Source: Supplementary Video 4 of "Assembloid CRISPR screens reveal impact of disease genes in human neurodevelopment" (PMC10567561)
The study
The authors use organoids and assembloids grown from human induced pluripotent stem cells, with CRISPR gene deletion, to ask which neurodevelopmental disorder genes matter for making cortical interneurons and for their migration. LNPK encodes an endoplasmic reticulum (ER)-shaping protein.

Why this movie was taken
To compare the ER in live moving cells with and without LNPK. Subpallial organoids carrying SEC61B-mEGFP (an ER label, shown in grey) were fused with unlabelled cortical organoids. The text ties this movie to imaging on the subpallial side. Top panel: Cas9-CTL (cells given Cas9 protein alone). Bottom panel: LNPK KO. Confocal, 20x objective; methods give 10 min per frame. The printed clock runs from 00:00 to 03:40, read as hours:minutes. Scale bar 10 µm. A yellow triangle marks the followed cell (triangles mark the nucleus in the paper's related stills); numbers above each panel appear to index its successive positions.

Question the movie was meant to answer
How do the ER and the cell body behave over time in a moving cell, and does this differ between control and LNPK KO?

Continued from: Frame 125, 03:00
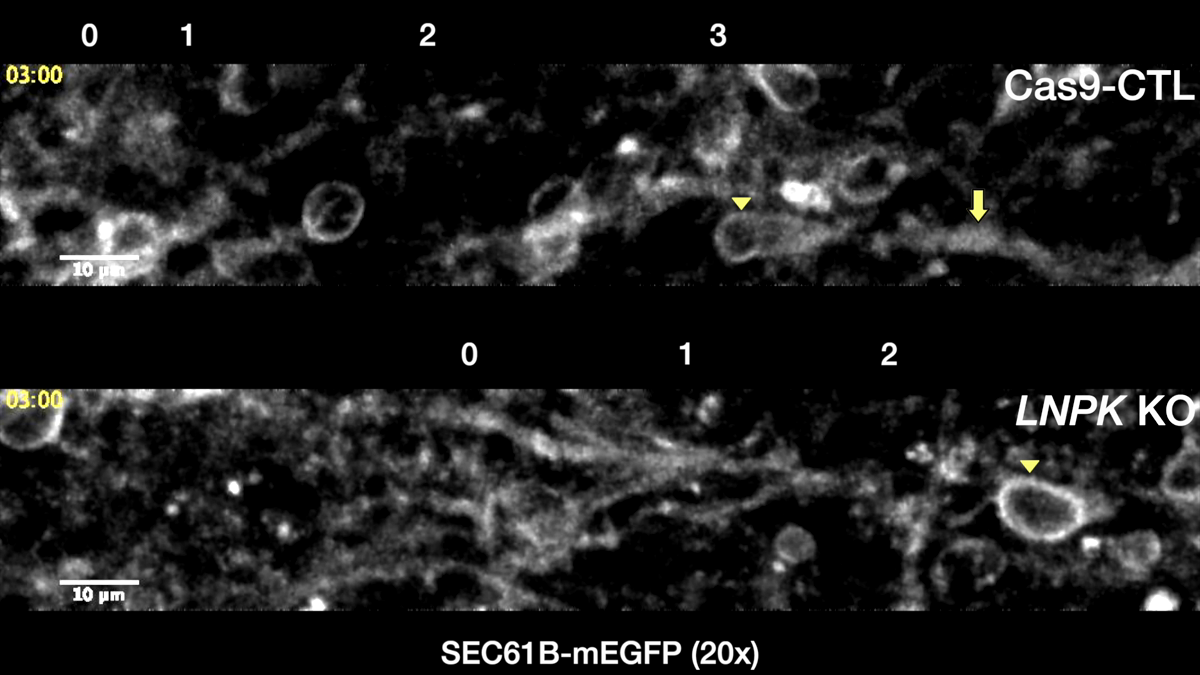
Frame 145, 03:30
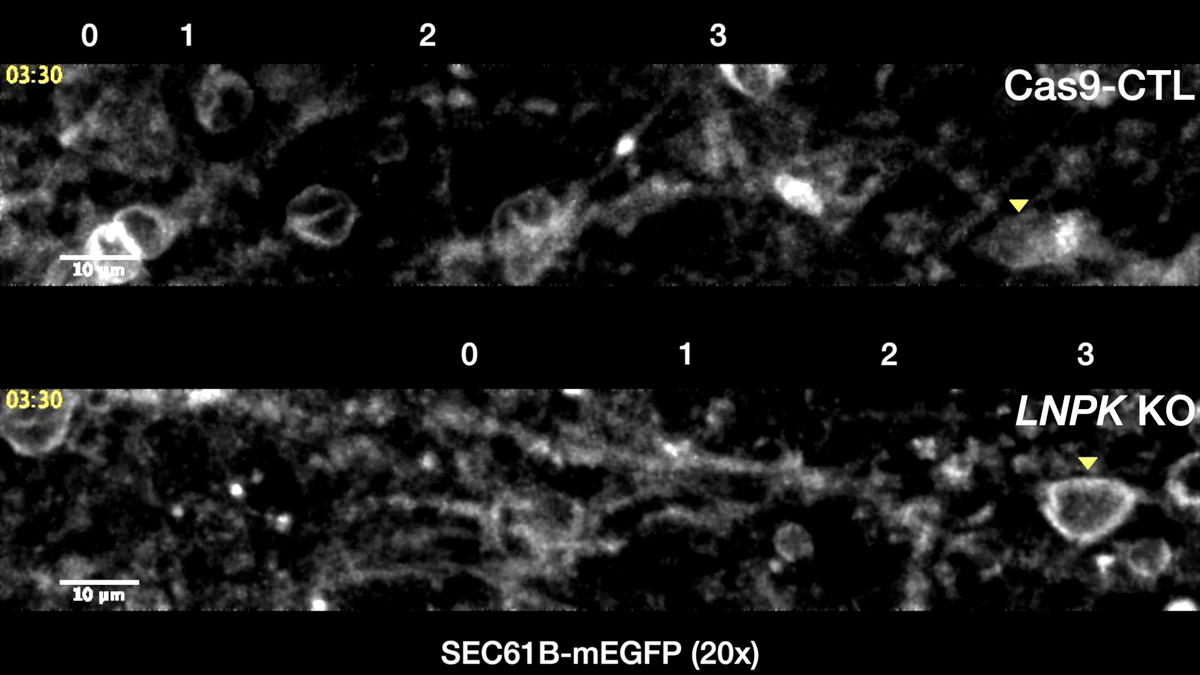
The control cell makes two fast nuclear jumps separated by a rest, while the LNPK knockout cell inches forward. By 03:10 the control nucleus advances about 15 µm, through the space held by its frontal ER cone but still well short of the arrowed swelling, which itself moves on about 5 µm. A nearly continuous ER strand then joins the two, strengthening the case that both belong to one cell. The nucleus waits, round, to 03:20 as the link retracts to a short stub and the swelling thickens about 22 µm ahead. By 03:30 the mark sits about 20 µm further on, where that swelling was, so the nucleus has probably followed its ER again. Its envelope is blurred, probably out of focus, with dense ER at the front.

The knockout nucleus pauses under a broad ER cap, then advances about 3 and 2 µm into it as the cap thins, becoming wedge-shaped. Forward ER again stays attached. Measured against the surrounding tissue, which slides several micrometres along the path in the knockout and against it in the control, net travel is roughly 122 µm in control and 70 µm in knockout, but this is one pair.

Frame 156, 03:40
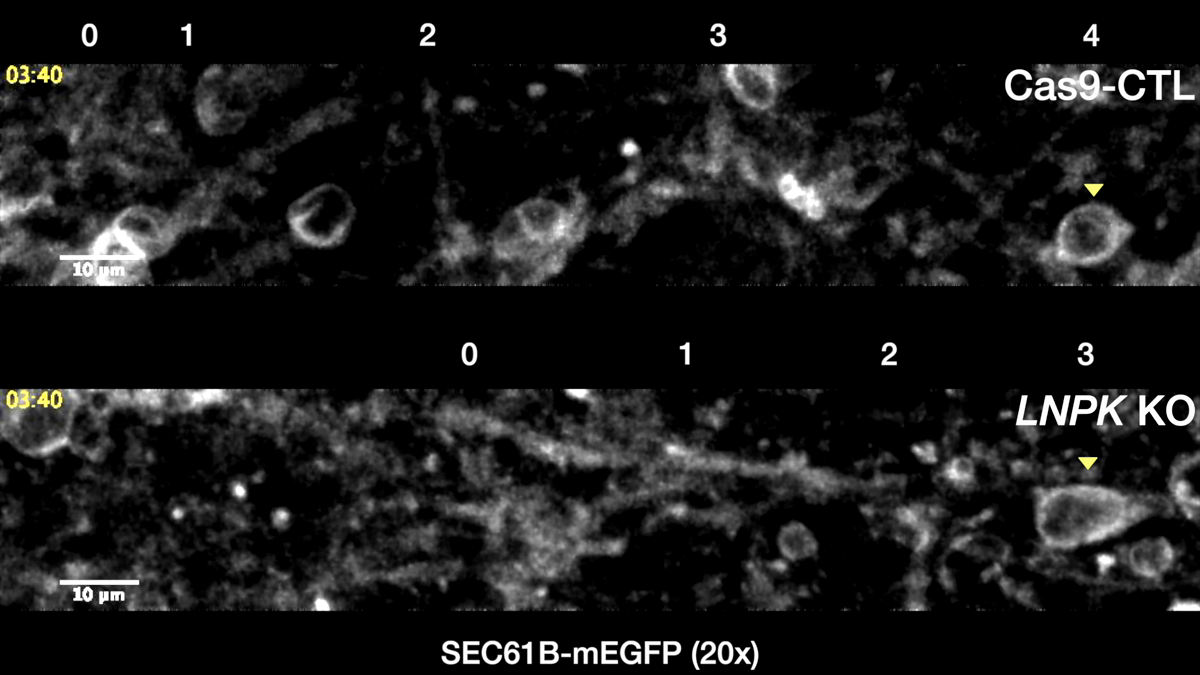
The control cell finishes its latest jump and settles, while the LNPK knockout cell stays in place and rebuilds ER at its front. The control nucleus advances about 9 µm, onto and slightly past the dense ER that lay ahead of it at 03:30. It becomes a round, sharp ring, supporting the earlier reading that its blur was a focus effect. ER now forms only a small point in front and a short tail behind, so the forward store has probably been gathered around the nucleus.

The knockout nucleus shifts by less than 1 µm but changes from a wedge to a forward-pointing teardrop about 12 by 8 µm, with a blunt rear and an ER cone leading into a process. This suggests forward tension or confinement, perhaps before another jump, which the movie does not show.

Relative to the surrounding tissue, net travel ends near 130 µm for control and 70 µm for knockout. Both cells load ER forward and jump; the control's ER ranges farther ahead. That fits impaired ER advance without LNPK, but one pair cannot establish it.

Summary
Migrating human forebrain cells advance by sending ER into the leading process and then bringing the nucleus up to it. SEC61B-mEGFP shows both steps because it labels the ER and the continuous nuclear envelope.

The control cell repeats this cycle. Its ER gathers about 23 µm ahead by 01:00, and its nucleus jumps there by 01:10 and about 10 µm further by 01:20. ER then reaches about 30 µm ahead by 01:50, and the nucleus arrives by 02:10. ER extends again from 02:20 to 03:00, followed by a jump at 03:10 that stops short of it and one at 03:30–03:40 that reaches it. Between jumps the nucleus rounds and nearly stops.

The LNPK knockout cell also jumps, at 00:10–00:40, 01:40–02:00 and 02:40–03:00, with smaller advances later. Its ER forms caps or cones that precede some moves but stay against the nucleus. By 03:40 net travel relative to the surrounding tissue is about 130 µm in control and 70 µm in knockout. Microtubule motors and actomyosin probably drive these steps, but neither is labelled.

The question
The movie answers partly. In the control, ER moves well ahead, the nucleus waits, and then it travels to the ER's position; 01:00 to 01:10 and 01:50 to 02:10 show this best. These sites held little or no ER before the arrowed ER came and were dark again after the nucleus had passed, and 02:40 shows a nearly continuous ER link. In the knockout, forward ER stays close to the nucleus (02:50–03:00 and 03:40 most clearly; the 01:50 cap and the later forward corner overlap ER features fixed in the tissue), and the cell covers less ground. LNPK is not required for perinuclear ER or for jumping. One cell per genotype, one plane, ten-minute gaps, overlapping neighbours and uncertain identity in early control frames prevent attributing these differences to LNPK. Two of the authors' other movies fit the picture. Another SEC61B-labelled cell, whose genotype its title does not give, sends ER about 30 µm ahead and lands its nucleus there ten minutes later. In a Dlxi1/2b::eGFP pair the marked positions are about 44 and 40 µm apart in control and 32 and 26 µm in LNPK knockout.

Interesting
The distances between the authors' numbered positions grow in control (about 12, 30, 37 and 47 µm) but stay near 25–27 µm in knockout. These are not single strides: the last control interval holds two jumps with a rest between. ER reach might still set how far the nucleus goes, or the control's path may simply become clearer. Confidence is low; correlate ER lead distance with the following advance across many cells, including LNPK rescue.

The knockout nucleus becomes pear-, bean- and teardrop-shaped (00:10–00:30, 03:40), while the control is mostly round or oval. Altered nuclear coupling or tighter gaps could explain this, but the control's fastest transits fall between frames, so its nucleus may deform unseen. Fast three-dimensional imaging in uniform channels, with lamin and myosin labels, could separate these.

Control forward ER stays in place and compacts as the nucleus approaches (02:00), suggesting anchorage at the front, though at 03:10 it moves on about 5 µm during a jump. Confidence is moderate for the behaviour at 02:00 and low for anchorage. Co-label centrosome and microtubules, and bleach ER repeatedly to test whether front and perinuclear ER remain connected.

